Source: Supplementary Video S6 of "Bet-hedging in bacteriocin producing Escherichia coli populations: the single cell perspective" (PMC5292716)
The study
The authors grow Escherichia coli carrying plasmids for colicins (toxins that kill related bacteria) from single cells on agar pads and follow colicin expression, cell size and division in individual cells by time-lapse microscopy. Three colicin types (A, E2, E7) and a colicin-free control are filmed.

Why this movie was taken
It is the colicin A strain grown with an inducer. E. coli MG1655 carries the colicin A operon on pBR322 and a reporter plasmid, pUA66-ColA, in which the colicin A promoter drives GFP. Green reports activity of that promoter, used as a proxy for colicin expression; grey is phase contrast. The M9-glucose agar pad contains 50 ng/mL mitomycin C, a DNA-damaging agent, at a sublethal dose. Single panel, 100x oil lens, 37 °C, cells growing as a monolayer. The methods state one image every 10 min; no clock or scale bar is visible in the frames supplied.

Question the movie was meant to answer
With mitomycin C present, how do green signal, cell shape and division behave across the cells over time?

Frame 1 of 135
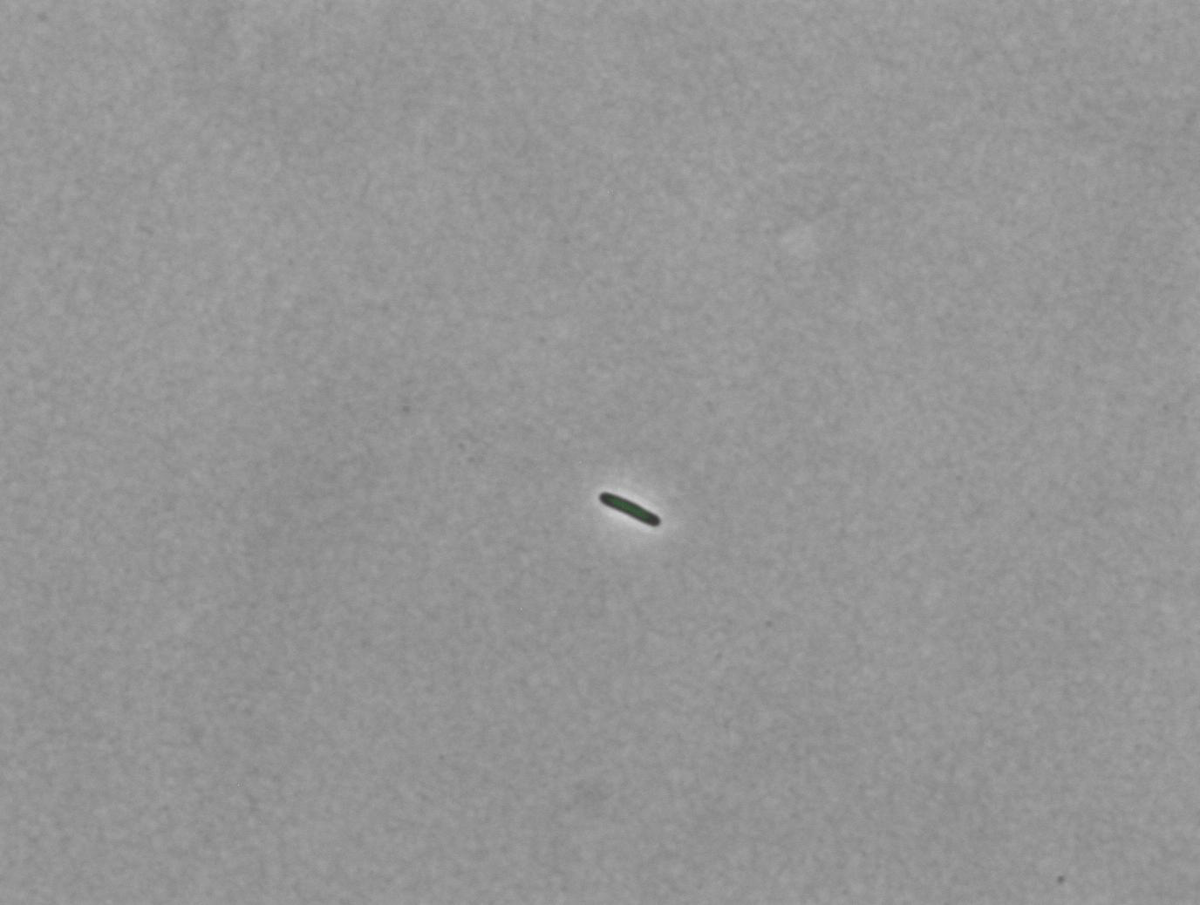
A single *E. coli* founder cell carries the colicin A operon on one plasmid and, on a second, GFP driven by the same promoter. From other work, LexA normally holds this promoter nearly silent. Mitomycin C crosslinks DNA; when replication stalls at the lesions, RecA assembles on single-stranded DNA and triggers LexA to cleave itself. That SOS response releases repair genes, the colicin operon (toxin, immunity and lysis proteins) and SulA, which blocks FtsZ ring assembly so that a cell keeps elongating without dividing. The lysis protein can eventually kill the producer and let colicin out. At this sublethal dose the test is whether descendants of one cell share a single response or split into dividing, filamenting and strongly expressing cells.

For now the founder looks like an ordinary intact rod, short, smooth-sided and dense in phase contrast, with no visible constriction, so it has neither filamented nor visibly begun to divide. Its GFP signal is faint, so the promoter has so far yielded little reporter, probably basal leakage or GFP inherited from before plating. One frame cannot exclude early induction, because damage must first be sensed and new GFP must mature before it fluoresces.

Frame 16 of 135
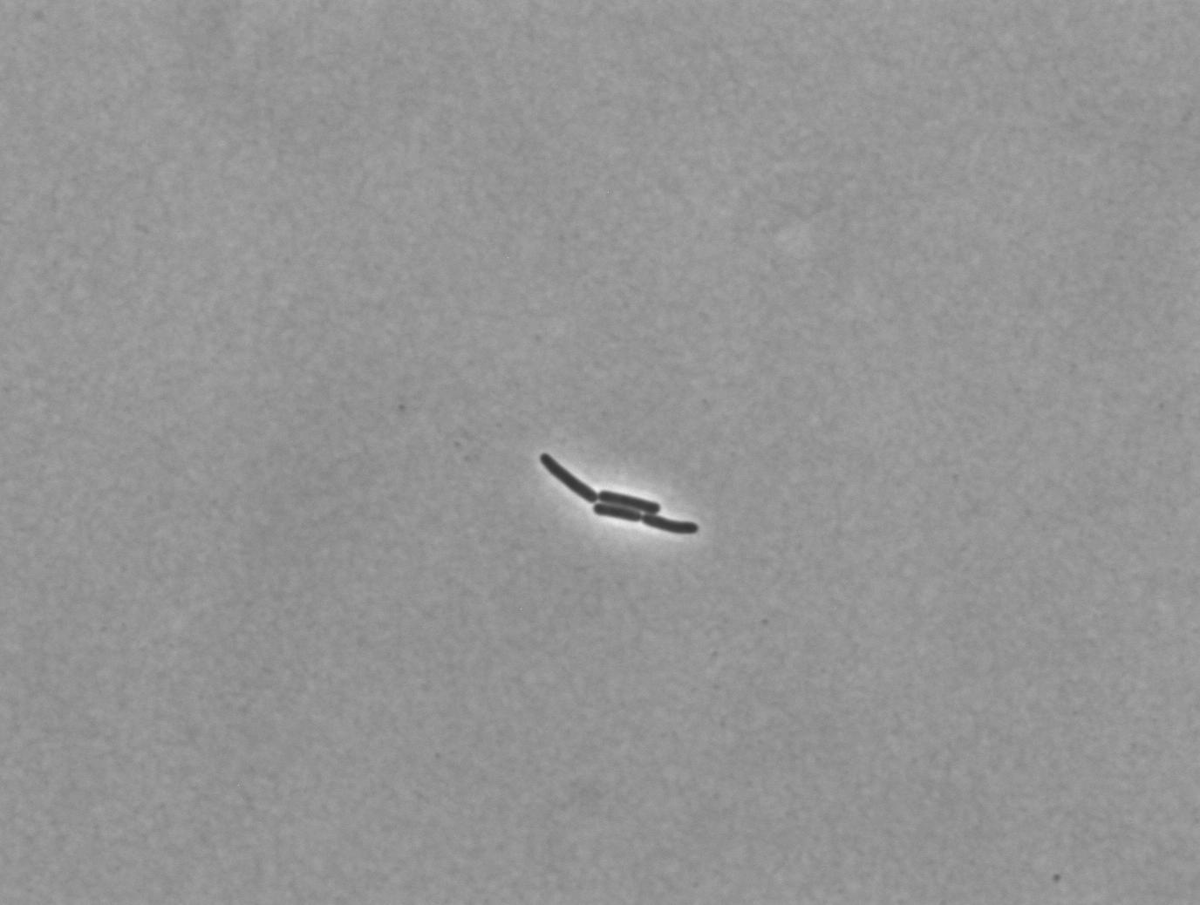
The lineage is still growing and dividing. Two rounds of binary fission have turned the founder into four rods: a midcell septum appears at frame 5, and both daughters have divided by frame 12. At the stated 10 min per image, that is about 70 min between rounds. FtsZ rings must therefore still be assembling and constricting, so any SulA made here has not blocked division. The dose is either causing little damage so far, or repair is keeping pace with it. The four cells differ modestly in length, but none is clearly a filament.

The founder's faint GFP dips at frame 3, returns at frames 4–5, and is passed to both daughters before disappearing after frame 7. Disappearance over about one doubling fits my earlier guess of carried-over GFP that growth dilutes. The dip is probably a flicker around the display's lower cut-off, below which weak GFP would not show. The promoter therefore appears to be near its silent state, but low output cannot be excluded.

As the chain elongates, the two inner cells buckle past each other and come to lie side by side, starting the monolayer.

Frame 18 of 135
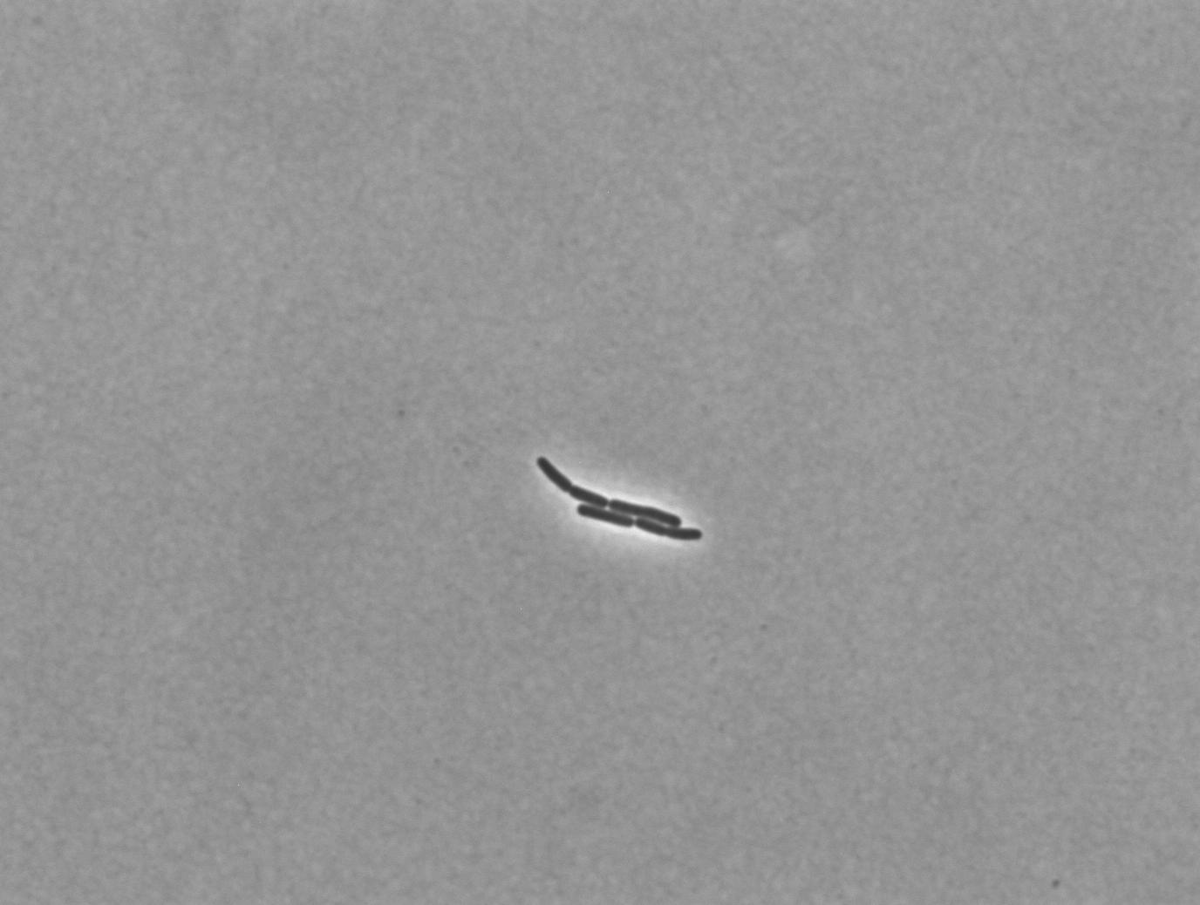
The lineage enters a third round of division, so FtsZ rings still form and constrict despite the mitomycin C. The four rods together lengthen by about 7% per image, which would double them in roughly ten images. Then, between frames 17 and 18, the longest, at one end of the chain, resolves into two separate rods. The cell at the opposite end now shows a septum near its middle. The inner pair has not clearly divided, although the longer one bends slightly near midcell, which could be an early constriction or just mechanical bending.

These sisters and cousins are therefore drifting out of step. Ordinary variation in birth size and septation timing is enough to explain this. A brief SulA delay in the longer inner cell is possible, but it is still no longer than the end cell was just before dividing, so nothing marks it as a filament.

No cell shows clear GFP, so the colicin A promoter gives no sign of induction. Elongation also slides the two rows along each other, extending their side-by-side contact.

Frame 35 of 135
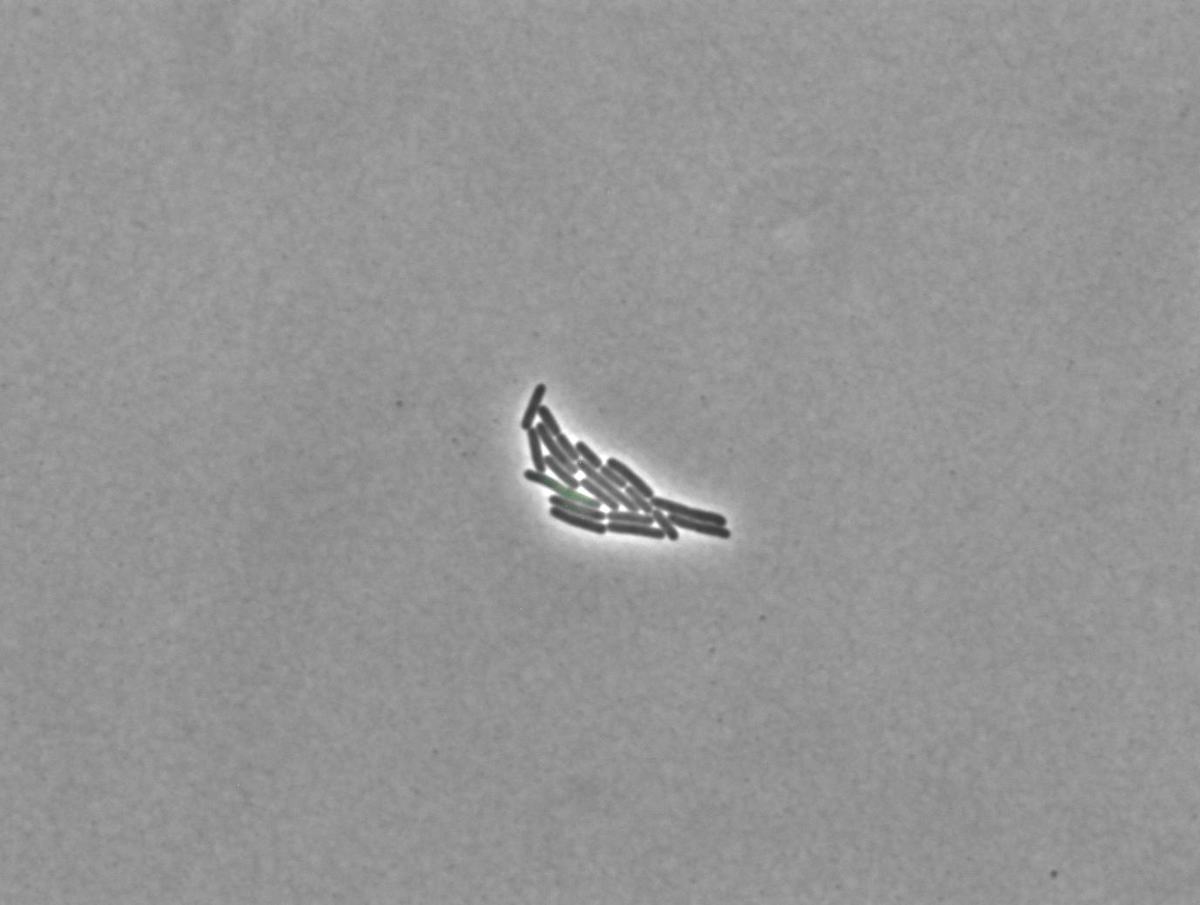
The lineage is still dividing under mitomycin C, but one cell has now switched on the colicin A promoter visibly, and a second is just starting. Five rods have become roughly twenty. The long inner cell I suspected of a SulA delay had divided by frame 19, so its bend was a constriction. A later, longer rod along the colony edge also splits by frame 34, so FtsZ-driven division remains widespread.

The new producer lies at the edge of the packed cluster and has not divided since frame 24, about 110 min. It is now longer than its cousins are when they split, so division delay accompanies its GFP, as expected if SulA and colicin are released from LexA together. A rod beneath it shows fainter GFP. Neither is the cell that glowed weakly at frames 28–30: that one was an adjacent rod, which divided at frame 30 and whose daughters fell below detection by frame 32. That earlier signal was therefore a brief, weak event compatible with division.

Isolated onset on a shared pad suggests differences in damage, repair or LexA release, although spontaneous SOS activation would look similar. Elongating rods keep sliding into side-by-side rows.

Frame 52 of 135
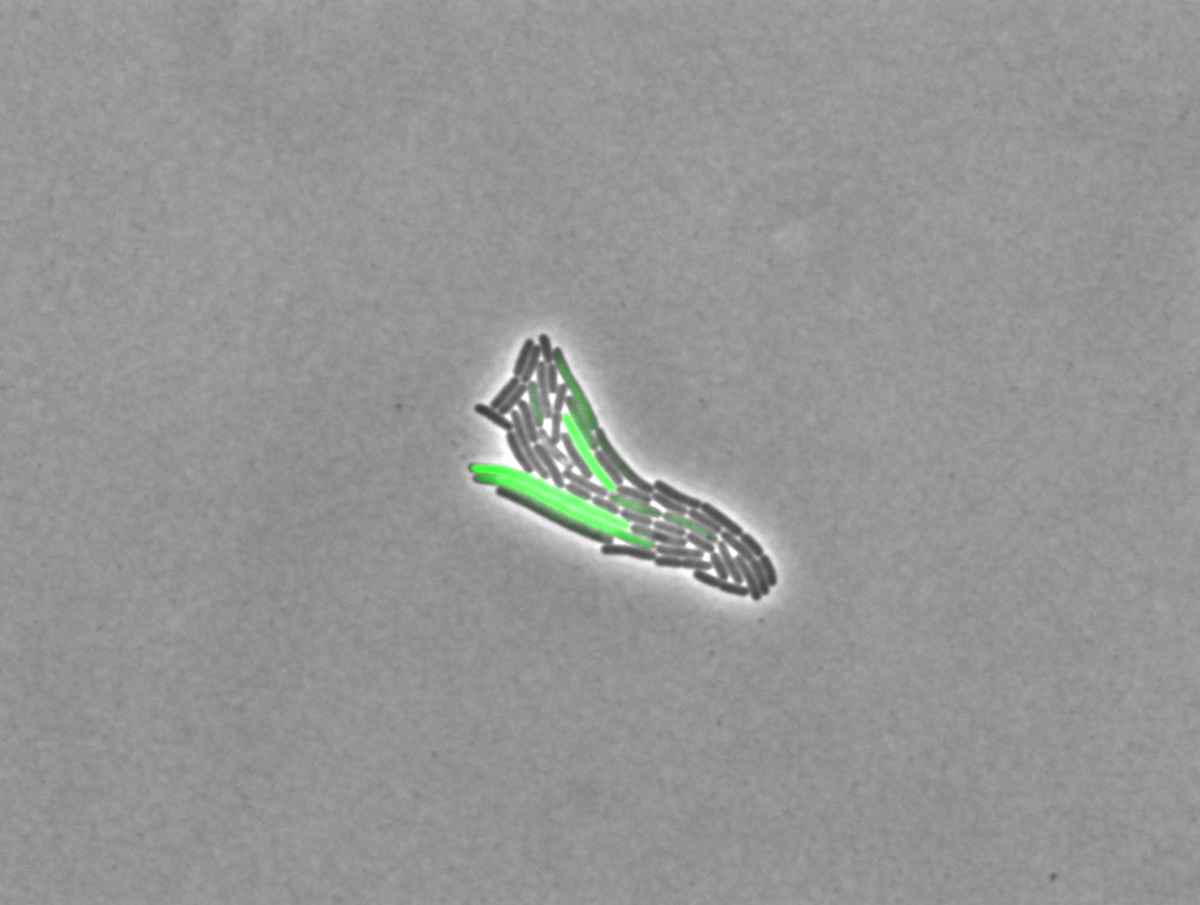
The colony is splitting into cells that keep dividing and cells that strongly induce the colicin A promoter while elongating. The rod that glowed at frame 35 brightens steeply by frame 41, and its neighbour follows. They lie side by side and extend to roughly three to five times the length of ordinary neighbours with no clear septa, so both are now filaments. Sustained LexA loss probably drives both changes, opening the colicin promoter while SulA blocks FtsZ rings. Growth continues because wall synthesis along the sides does not need those rings.

These two are not sisters. Followed back, one descends from each daughter of the founder, so they last shared an ancestor at the first division. Recently inherited damage cannot explain their joint onset; independent damage, or something shared by position, fits better. A separate rod across the cluster turns on around frame 41, then brightens and lengthens, and several others show weak GFP by frame 52.

Most cells remain dim and short, and the colony has roughly doubled in area. A long dark rod beside the bright pair suggests that length and promoter output are not strictly coupled. No bright cell has visibly lysed.

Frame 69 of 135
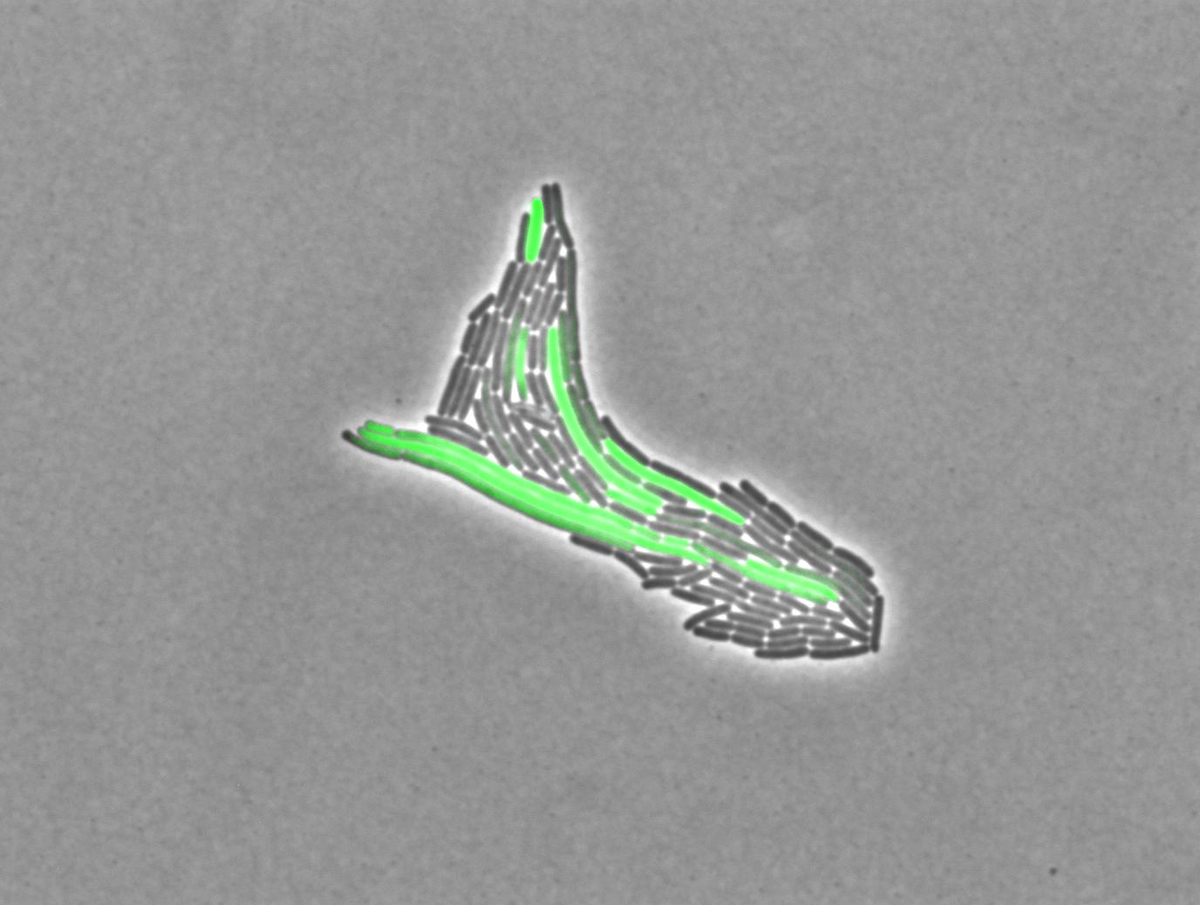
The induced state is spreading to more cells at separate sites while most of the colony keeps dividing, and induction is not all-or-none. The bright bundle nearly doubles in length, so its filaments still make wall and GFP despite the colicin load. They are not wholly blocked in division: the upper one constricts near its free end at frames 57–58 and cuts off a short, bright cell by frame 60, and the lowest shows a similar constriction by frames 68–70. FtsZ can therefore act at one place in a producer while its promoter stays active. The long dark rod beside the bundle now carries GFP, so it probably only lagged.

Further filaments brighten along the concave edge and beyond the bundle's far end. A cell near the colony's narrow tip goes from faint at frame 58 to intense by frame 63, yet stays only modestly longer than its neighbours. That is better evidence that promoter output can outrun filamentation.

Other weakly glowing cells fade, notably the long thin rod on the concave edge. Repair probably let LexA re-accumulate while growth diluted the stable GFP, though bleaching could contribute. No bright cell has visibly lysed.

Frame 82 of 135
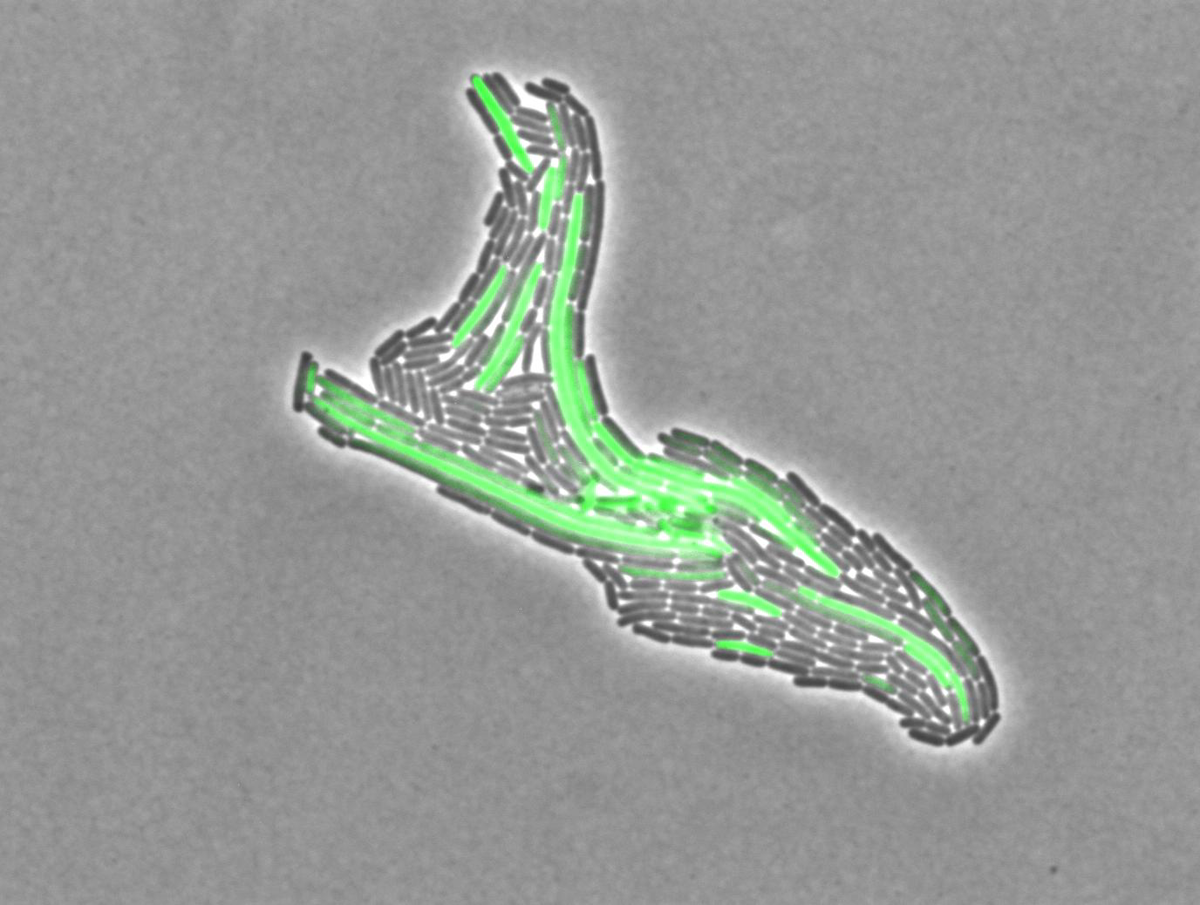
More cells are entering the SOS-like state while short, dim rods keep dividing, so induction is recruiting new producers rather than converting the colony at once. One rod on the lower margin shows no GFP at frame 74, is faint by frames 77–78 and bright by frame 80, a rapid reporter rise consistent with LexA release. Others, such as the outer-edge group first glowing around frame 73, stay weak, which suggests partial or transient derepression.

The bright cell at the narrow tip has now grown to about two to three times the length of ordinary neighbours, so its elongation lagged induction rather than being absent. Sustained SulA would explain this delayed filamentation. Filaments of the main bundle still shed short cells at their free end; the lowest releases a dim one at frames 80–82.

Between the two long bundles, bright cells become jumbled and blurred by frames 80–82. Filaments that seldom divide relieve little of their length, so compression has probably buckled cells out of the monolayer. Lysis is possible, but GFP remains concentrated there and no ghost cell is clear, so I cannot call it colicin release.

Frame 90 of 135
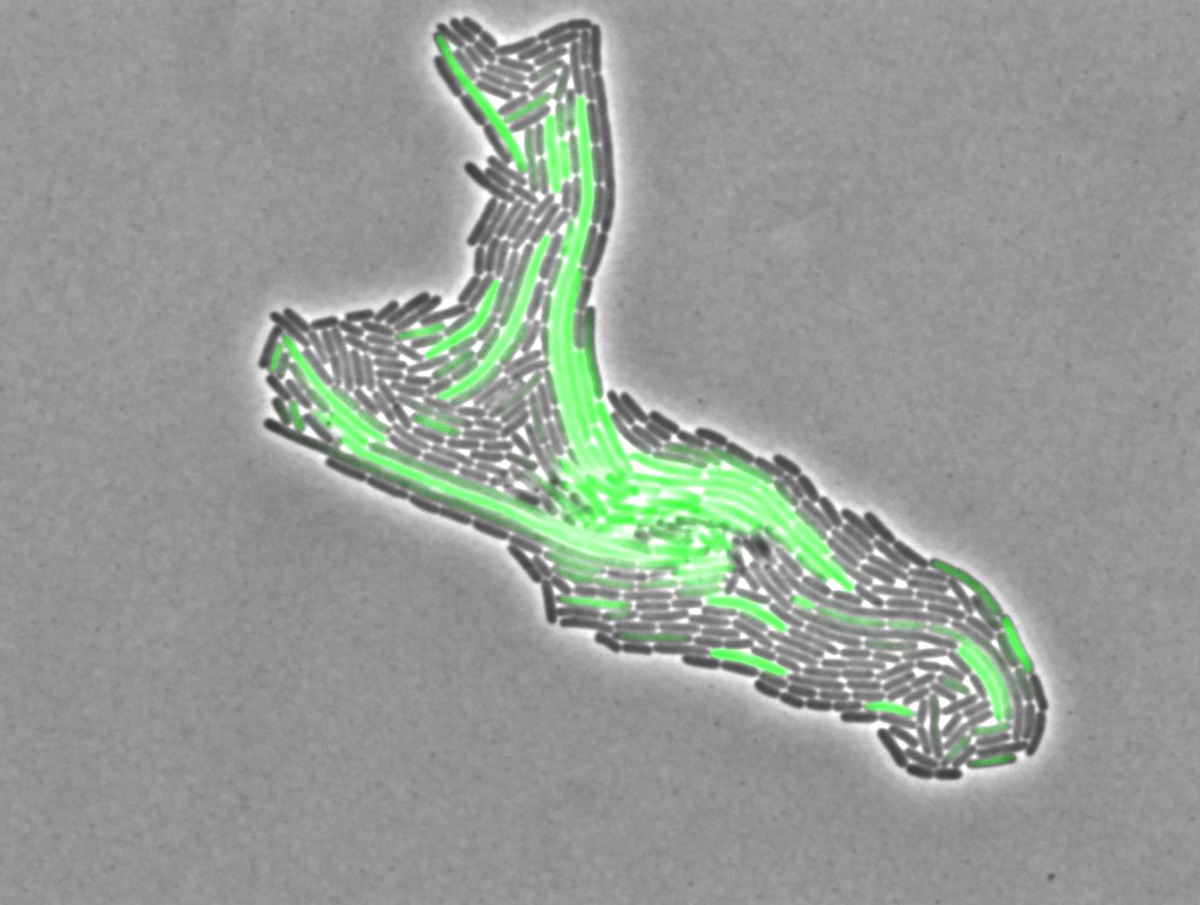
Over this interval, new colicin A producers appear, some cells seem to be recovering, and one has probably died. Short rods in the wedge between the two bundles show weak GFP from about frame 85, and others follow around the lower-right end. Along the outer margin there, faint cells brighten, so some weak induction was the start of a stronger response. The opposite happens inside that end: from frame 85 a long glowing track fades inward and shows gaps between shorter segments. Falling SulA may be letting FtsZ divide those cells while growth dilutes their GFP.

At the main bundle's free end, a bright filament continuous at frame 83 is interrupted by a pale gap at frames 84–85. The outer stub left beyond it stays short and mottled with GFP while the rest grows. This looks like a producer segment that ruptured, perhaps after septation, and left remnants, though its small size makes the call tentative.

The filament at the upper tip lengthens by roughly half without a clear septum, so arrest has not stopped its growth. Bright cells in the central tangle spread and overlap further, supporting buckling under compression. Its haze is probably out-of-focus GFP, and the stacking could hide other losses.

